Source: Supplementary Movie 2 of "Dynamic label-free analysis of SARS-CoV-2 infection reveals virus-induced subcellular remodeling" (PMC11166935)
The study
The authors film living human U2OS cells expressing ACE2 by holotomographic microscopy, which maps refractive index without any dye, and use machine learning to outline cells and organelles. They compare uninfected cells, cells infected with SARS-CoV-2 (Wuhan or Omicron BA.1) and cells expressing the fusogenic protein Syncytin-1.

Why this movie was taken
It is one of seven uninfected control movies (the label "M" presumably means mock). Right: refractive index in grey (brighter presumably means higher index). Left: the same field with computed masks, not fluorescence: nuclei cyan, nucleoli magenta, mitochondria red, lipid droplets green; the white lines appear to be cell outlines. Masks are predictions and may miss or misplace objects. Images are maximum projections from -2 to +6 µm around focus. The printed clock runs from 00h00 to 37h00 over 75 frames, so about 30 min apart if evenly spaced. Scale bar 20 µm.

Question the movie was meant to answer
How do the cells and their nuclei, nucleoli, mitochondria and lipid droplets look and change over time without infection or induced fusion?

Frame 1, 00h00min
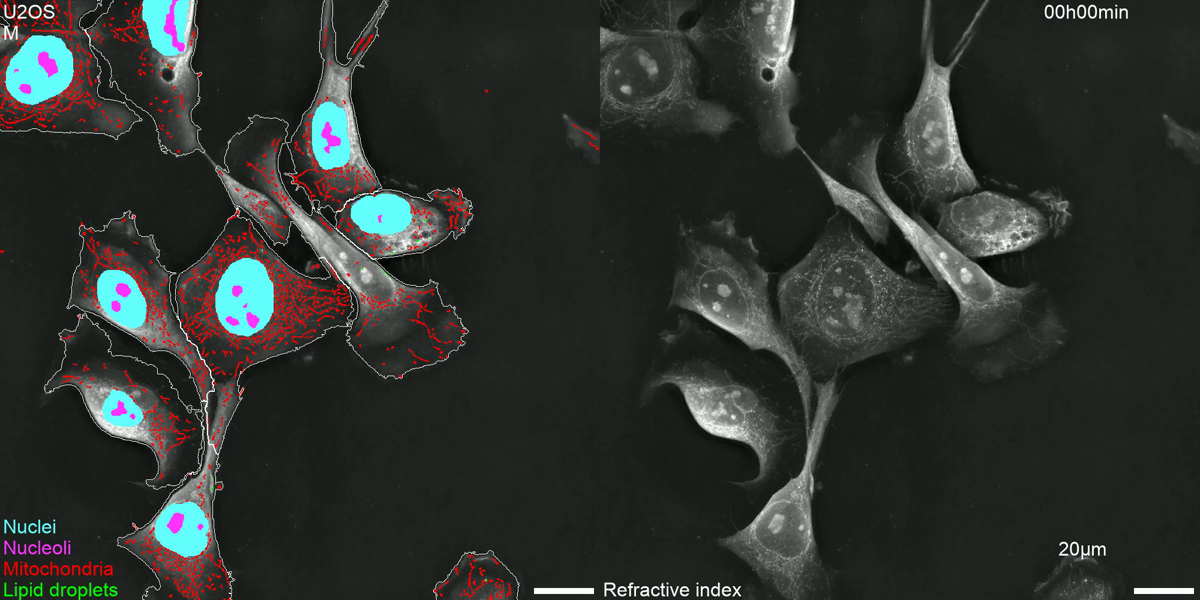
These are U2OS osteosarcoma cells expressing ACE2, the receptor SARS-CoV-2 uses to enter cells, but here they receive neither virus nor fusogen. Refractive index largely follows dry mass concentration, so dense organelles stand out without dye. Nucleoli, which make ribosomal RNA and assemble ribosomal subunits, are packed with protein and RNA. Mitochondria supply ATP and are usually moved and spread along microtubules, while lipid droplets store neutral lipid. The movie asks how much cell shape, division and organelle layout vary on their own over 37 hours, the baseline for judging infection or fusion.

At the start, the cells look healthy and in interphase: most nuclei have smooth contours and one to several compact or lobed nucleoli, and no cell is rounded with condensed chromosomes. One crescent-shaped cell below the centre already has a lobed nucleus, so nuclear irregularity is present from the outset. The cells are sparse, and their broad lamellae and drawn-out tails suggest they are migrating. Neighbours touch yet keep separate borders, each visible nucleus apparently in its own cell. In the large central cell, mitochondria surround the nucleus and fan as threads into its tapering side, probably along microtubules. Lipid droplets are scarce. The spindle-shaped cell beside it does have a nucleus with bright nucleoli, which the mask missed. Two cells contain dark, low-index cavities, probably fluid-filled vacuoles.

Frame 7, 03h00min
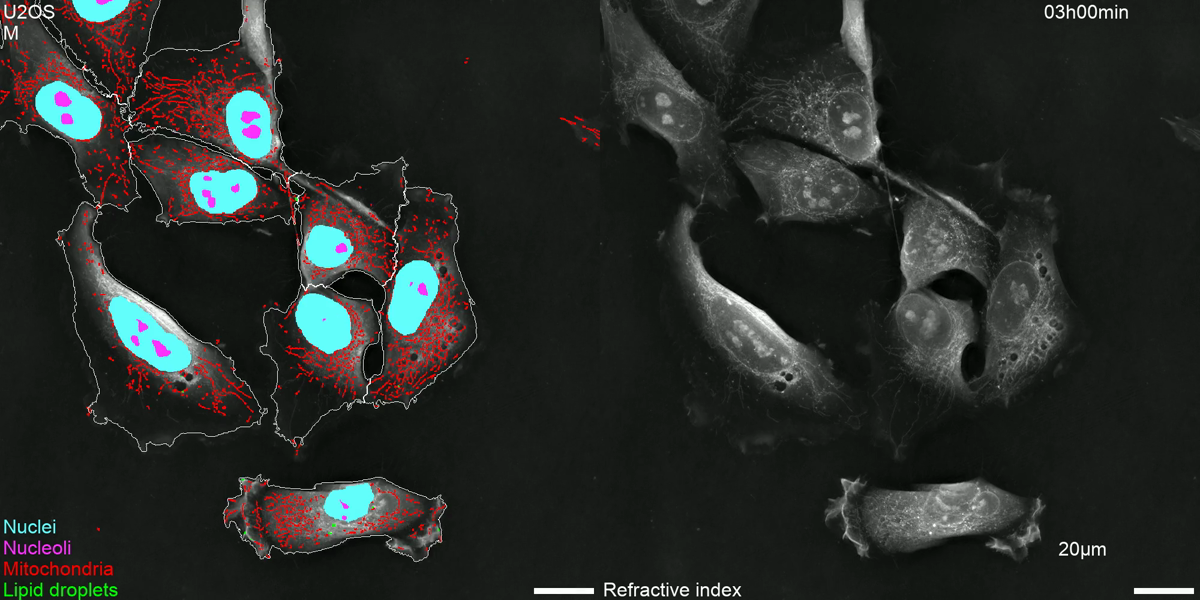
The large central cell divides, and its daughters spread back into the monolayer within this interval. It still has an intact nucleus and nucleoli at 00h30, so it was probably in late G2 at the start. By 01h00 it has become a dense sphere with chromosomes aligned in a plate and no nucleoli. Known drivers of such rounding are adhesion loosening and a stiffening actomyosin cortex, while mitotic kinases shut down rRNA synthesis and nucleoli disassemble. By 01h30 two round daughters are pinched apart; at 02h00 they are spreading but still compact and dense, and by 02h30 both are flat. Several small nucleoli have reappeared, as expected when rDNA transcription restarts, and mitochondria spread through both cells.

A vacuole-bearing cell crawls roughly 100 µm from above to the lower edge of the group, extending a broad lamella and keeping its vacuoles beside the nucleus. Neighbours repeatedly touch and rearrange, yet borders persist and nuclei stay in separate cells. Division and migration, with no visible fusion, explain the changed layout; lipid droplets remain scarce.

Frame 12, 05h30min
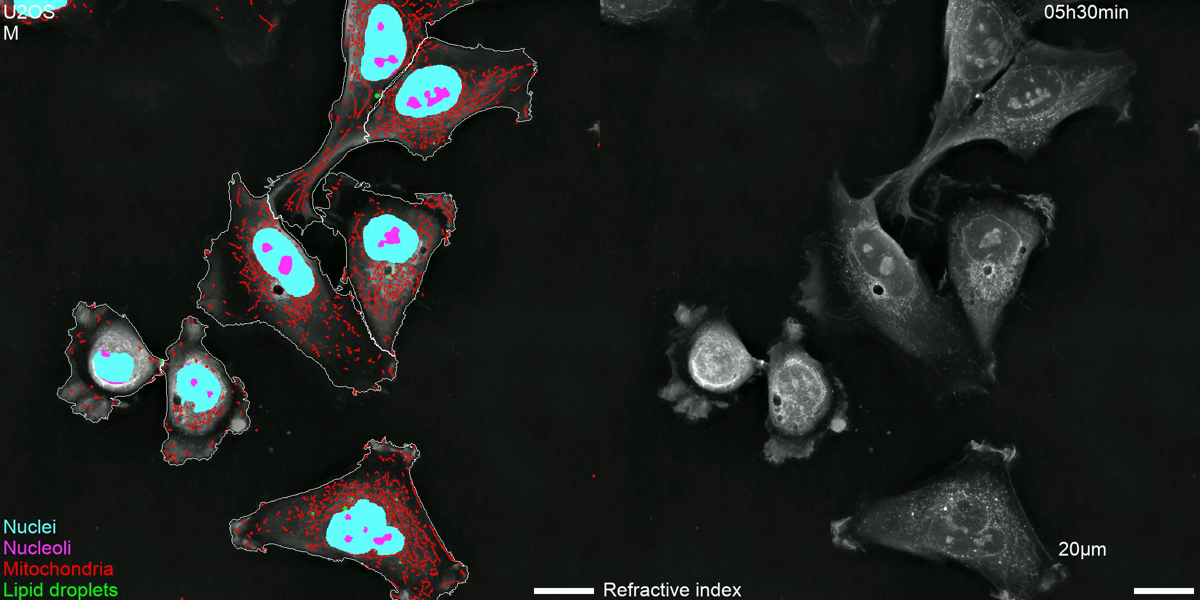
A second cell divides, the large vacuole-bearing one at the edge of the group. It is still spread with nucleoli at 04h00, yet by 04h30 it is a dense, rounded ball trailing fine retraction fibres, which in other cells guide respreading. By 05h00 two round daughters are joined by a thin bridge. At 05h30 they push out blunt protrusions and nuclei reappear. The bridge persists, so abscission is probably unfinished; its dense spot is probably the midbody, although the mask calls it lipid. One daughter contains a dark vacuole, probably inherited.

The presumed earlier daughters now have larger, compact nucleoli, consistent with growth and coalescence. Vacuoles shrink in one neighbour and appear in another, suggesting active membrane turnover.

Cells stretch thin tethers as they part, then lose them without merging. The isolated cell alternately contracts and spreads; its nucleus looks lobed despite no visible fusion, so irregular nuclei can occur in controls.

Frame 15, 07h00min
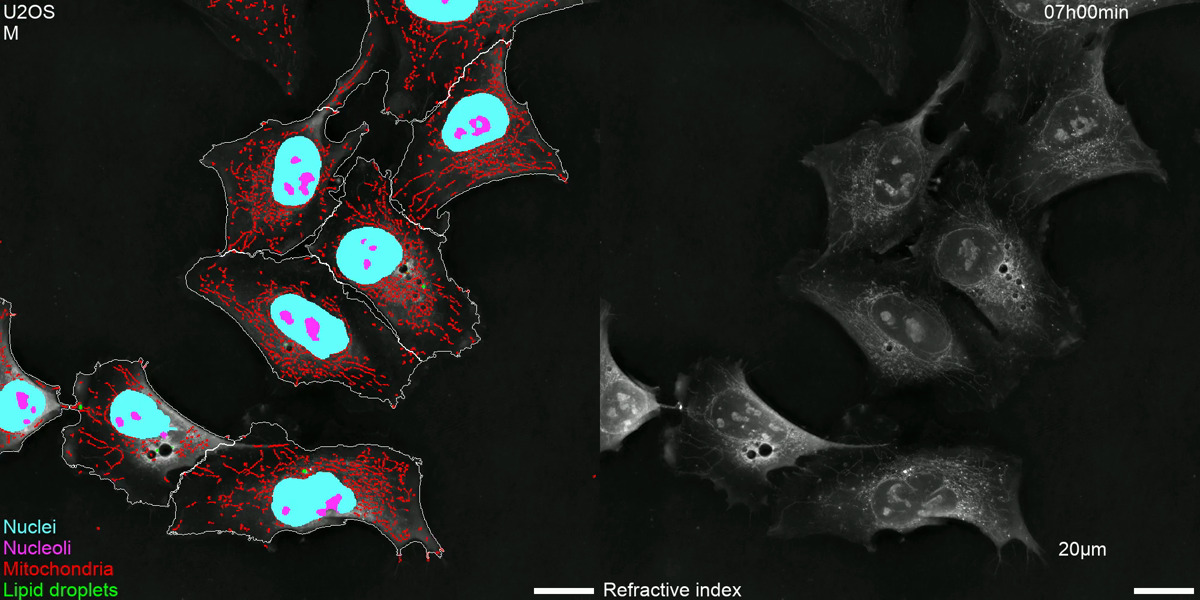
The second pair of daughters finishes respreading and migrates apart, while abscission still looks incomplete. By 06h00 both are flat, with several separate nucleoli, so rRNA production has probably resumed. A thin strand with the same dense spot links them at 07h00, two hours after the bridge first appeared. Its persistence there strengthens the midbody reading over lipid; in other cultured cells, cutting the bridge often takes an hour or more.

One cell of the upper pair crawls down toward the central neighbours behind a broad lamella. Its mitochondria line up into that front at 06h30, probably along microtubules. A tether to its partner stretches thin, then is gone by 07h00, and both cells stay separate.

Vacuoles shrink in one central cell while several collect in its neighbour and the nearer daughter's enlarge, so fluid-filled compartments keep remodelling without infection. The formerly isolated cell elongates and meets that daughter; its nucleus stays lobed and the border persists, showing contact without visible fusion.

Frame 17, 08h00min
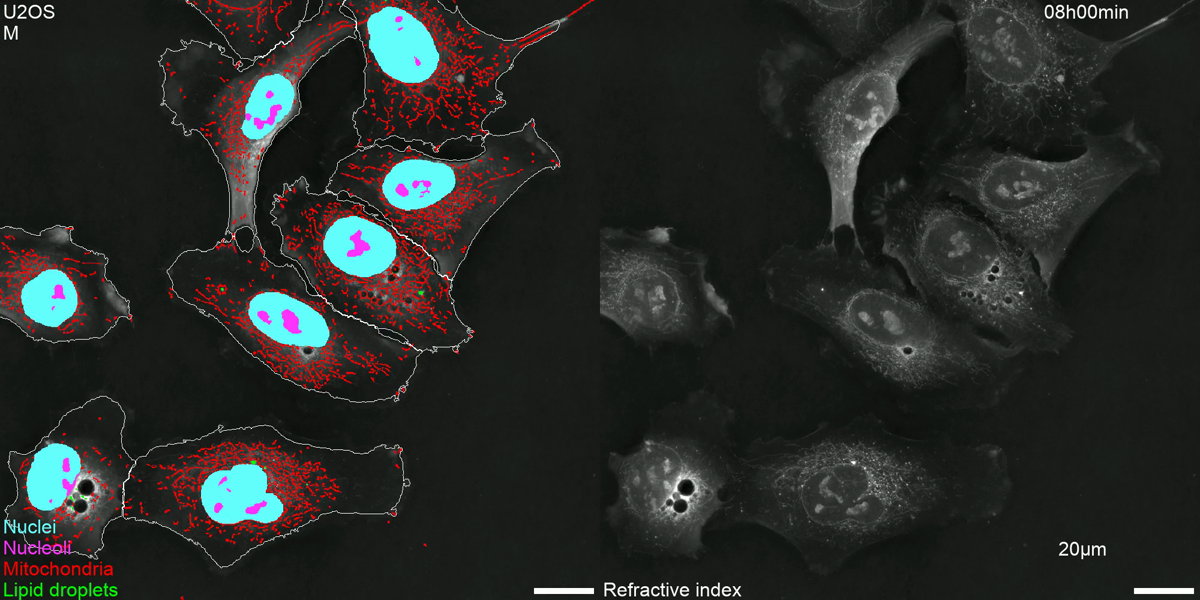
The second pair of daughters parts completely, so abscission probably finishes in this hour, two to three hours after the bridge appeared. By 07h30 only fine contacts remain between them; by 08h00 open space separates them, with no visible strand or dense spot. The sister now has dense, folded edges, probably actin-driven ruffles. The vacuole-bearing daughter draws in its pointed end and respreads, and its large vacuoles press against the nucleus beside several smaller ones, consistent with continued vacuole growth or fusion.

The upper-left cell, having reached the central group, reverses: its nucleus moves about 25 µm away, a lamella opens on the far side, and its stretched tail holds on by two fine strands. This may be contact inhibition of locomotion, in which touch suppresses protrusion. The upper-right cell instead retracts at 07h30, then spreads against the group.

More small vacuoles gather in one central cell, where nucleoli also appear to cluster, perhaps by coalescence or nuclear rotation. Borders persist everywhere, without visible fusion.

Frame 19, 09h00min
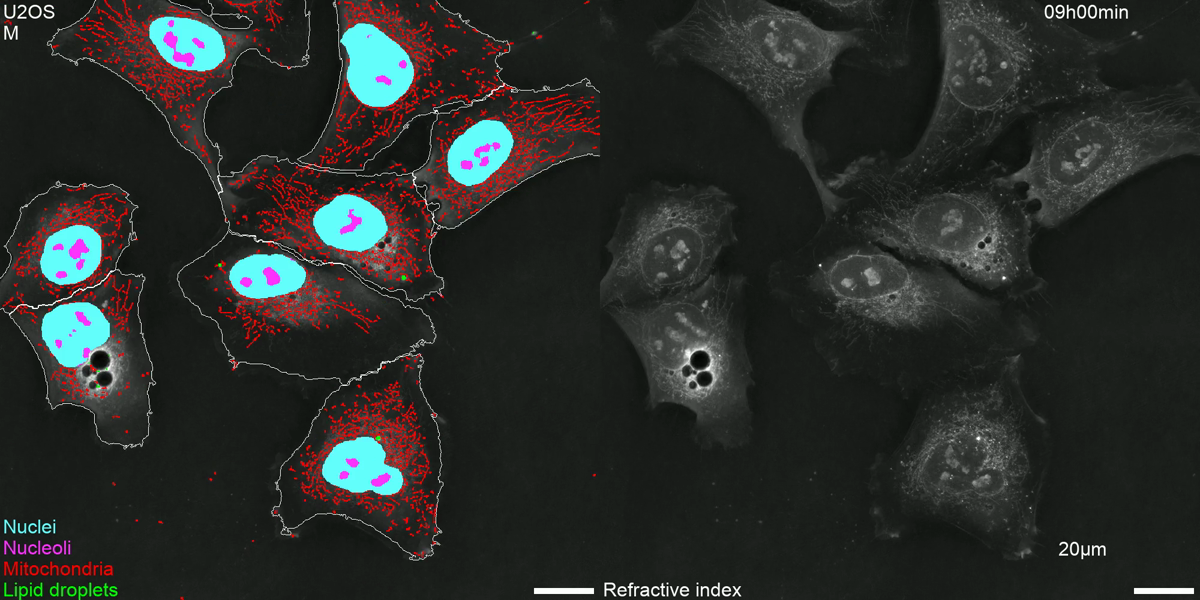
Cell-contact changes and fast crawling reshape the group this hour. The lobed-nucleus cell lets go of the vacuole-bearing daughter and, by 08h30, has a broad lamella on its far side. Its body then follows, and the nucleus moves about 30 µm by 09h00, bringing the cell against a central neighbour. Front protrusion before rear release is typical of actin-driven crawling, and turning away from touch fits contact inhibition of locomotion. The nucleus stays lobed. The vacuole-bearing daughter meets what is probably its sister, and a border remains between them.

The upper-left cell keeps moving away, its tail still anchored at the group. The upper-right cell opens a broad lamella away from the group, while the cell above it loses a long tail that thins, beads and breaks into specks. Specks also lie where the lobed-nucleus cell was; masked as mitochondria outside any cell, they are probably membrane remnants.

Vacuoles shrink or disappear in both central cells but enlarge in the daughter, so their turnover is cell-specific. No division or fusion is visible.

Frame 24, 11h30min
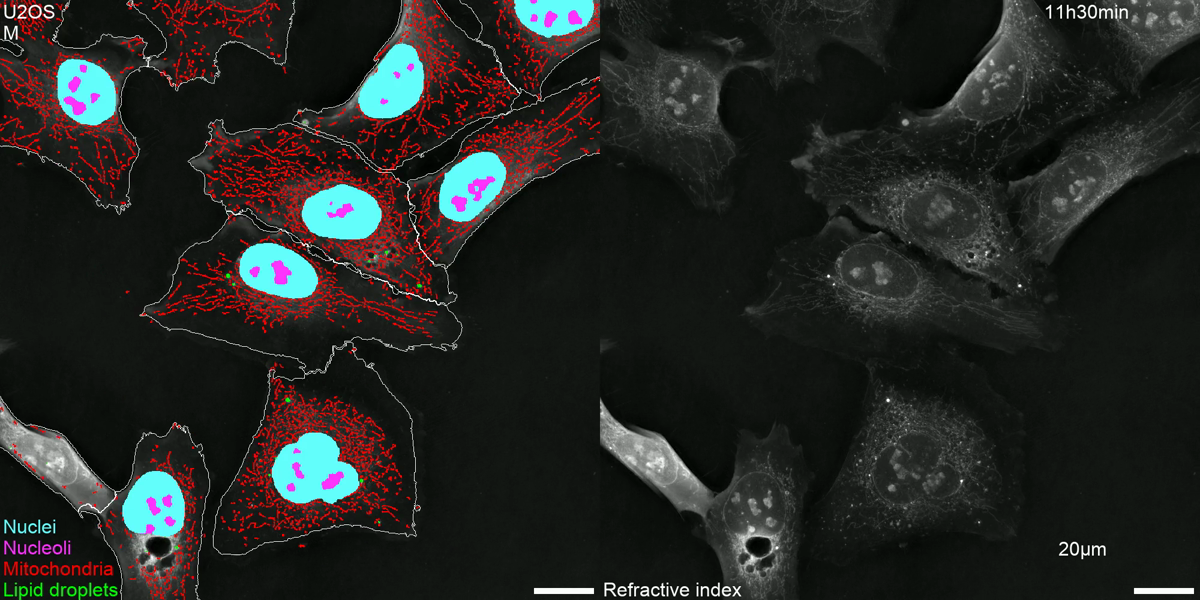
Cell crawling and contraction reshape the group, again without visible division or fusion. The vacuole-bearing daughter narrows at 09h30, respreads farther down and meets both its sister and the lobed-nucleus cell at 10h30. The lobed-nucleus cell then withdraws, opening a gap by 11h00, which fits contact inhibition but doesn't prove it. The probable sister develops concave edges and by 11h30 is narrow and dense, probably from actomyosin contraction and partial detachment; greater thickness could raise its apparent index. Nucleoli remain visible, so this isn't mitotic rounding, although the mask misses the nucleus.

The upper-left cell first moves back toward the group, then releases its contact after 10h30, its nucleus travelling about 30 µm in an hour. The upper central cell spreads into the vacated space, while mitochondria extend toward both ends of the cell below, probably along microtubules.

The daughter's few large vacuoles give way to one dominant cavity with smaller ones beneath, perhaps through fusion, although rearrangement in depth is possible.

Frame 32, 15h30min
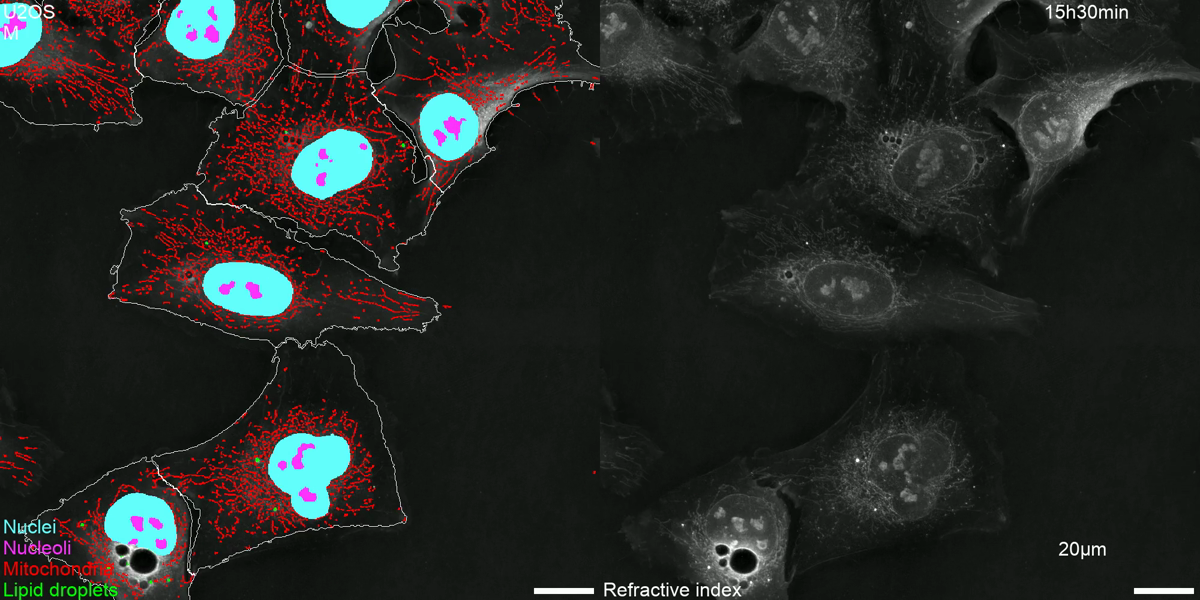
Crawling cells make and break contacts again, with no division or visible fusion. The upper-left cell sends a long, mitochondria-filled process to the lower central cell, touching it by 13h30. At 14h00 it opens a lamella on the opposite side; the process thins to a short tail by 15h00 and is gone by 15h30, while the nucleus travels roughly 45 µm from 14h00 to 15h30. This reversal again fits contact inhibition. The probable sister leaves the field, trailing a thread gone by 15h00. The right-hand cell crawls down, then pulls back with concave, dense edges, probably through actomyosin contraction.

The vacuole-bearing daughter's cavity shrinks, gives way to several by 13h00, then one large cavity dominates again from about 14h30 and presses on the nucleus. Its vacuoles therefore cycle, so the earlier dominance wasn't a one-way merger. The upper central cell forms a distinct vacuole by 12h30 that is later replaced by smaller ones.

The lobed-nucleus cell builds a broad border with the daughter, which persists. Its nuclear lobes shift but never resolve.

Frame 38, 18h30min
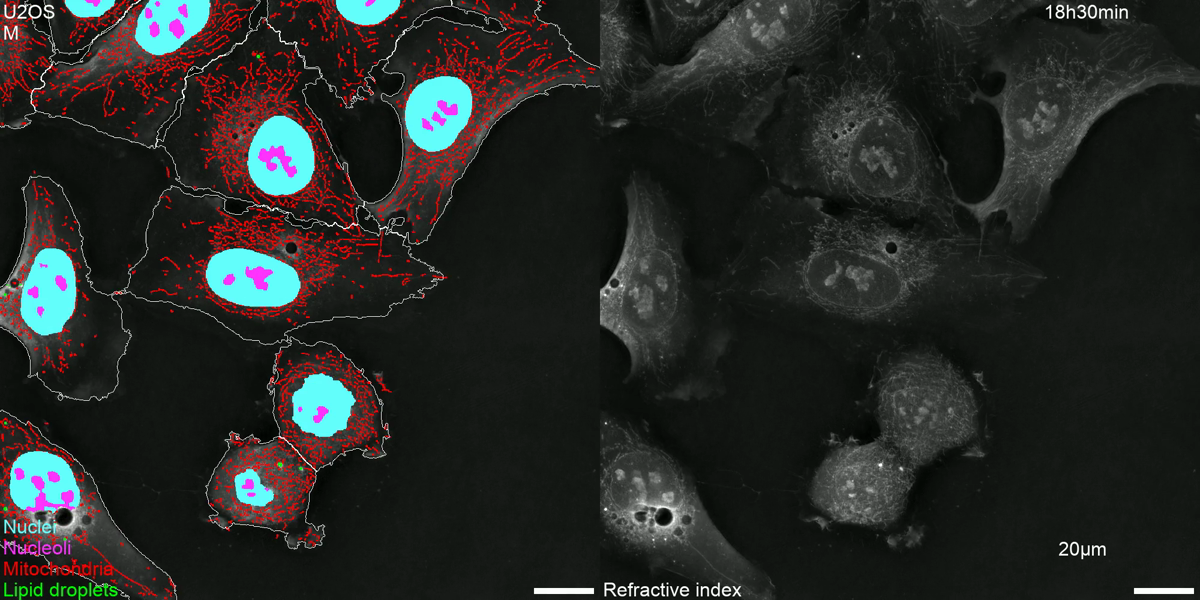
The lobed-nucleus cell now divides, showing that its irregular nucleus didn't prevent two-way chromosome segregation. At 17h30 it is still spread, but its nucleus is more compact and its outline blurred, perhaps in prophase. By 18h00 it is a dense ball in anaphase, with two separated chromosome plates and no nucleoli. Rounding, alignment and separation therefore fit within about 30 minutes. By 18h30 two respreading daughters have blunt protrusions, nuclei and small nucleoli, implying that rRNA synthesis is restarting. Nuclear envelope breakdown would have erased the lobes; the ragged new nuclear masks may be imprecise. Whether abscission is complete can't be told.

A cell enters from the edge where the probable sister left, so it may be that cell returning, though it was out of view in between. It briefly touches the vacuole-bearing daughter, then moves away and opens a lamella toward the lower central cell. The daughter's main cavity collapses to a slit at 17h00, splits into smaller ones, then partly re-expands, continuing its cycling. The right-hand cell retracts its tail, then respreads downward. No fusion is visible.

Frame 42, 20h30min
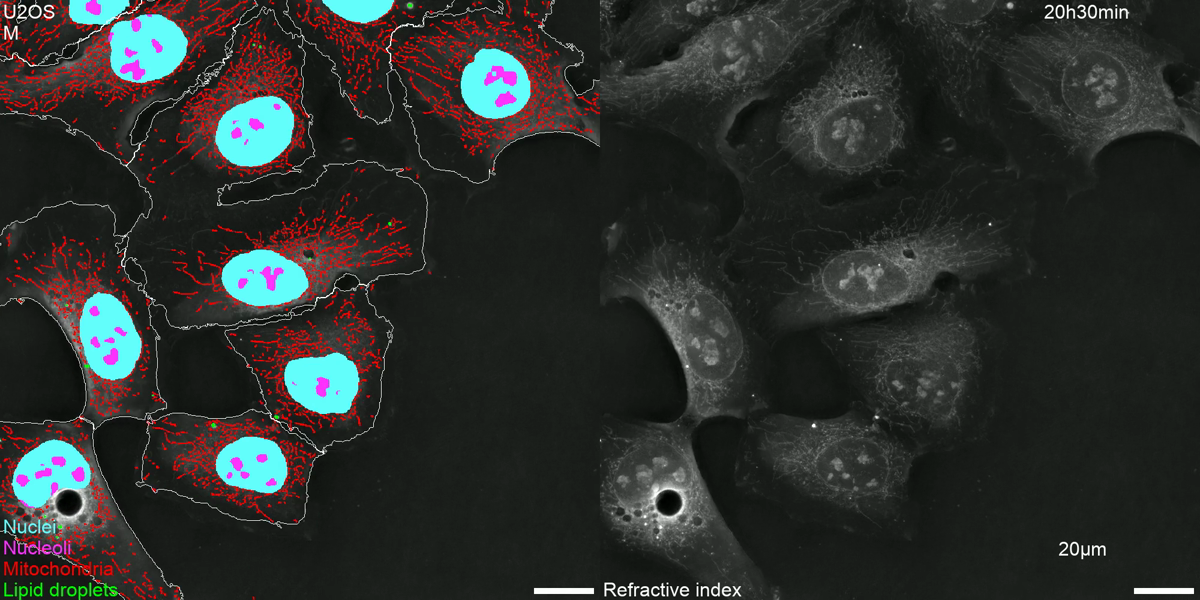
The newborn daughters of the formerly lobed-nucleus cell settle into interphase: by 19h30 both are flat and angular, mitochondria extend through their cytoplasm, and each has several nucleoli. The lower nucleus is now a smooth oval; the upper remains slightly irregular, with no clear rim. The daughters keep a shared border, where a bright speck masked as lipid could instead be a midbody, so abscission remains uncertain.

The cell that entered from the edge reverses direction after contact. It crawls toward the group, drawing out a mitochondria-containing tail, and meets several neighbours by 19h30. The tail disappears by 20h00, and a lamella opens on that side, with mitochondria fanning into it by 20h30. Its vacuole enlarges, then shrinks within an hour.

The right-hand cell releases the lower central cell, pulling in beaded tethers at 20h00 before respreading. The lower central cell replaces its pointed tip with a broad lamella. The vacuole-bearing daughter again has one dominant cavity, after two lay side by side at 20h00, perhaps through fusion of vacuoles. No division or cell fusion is visible.

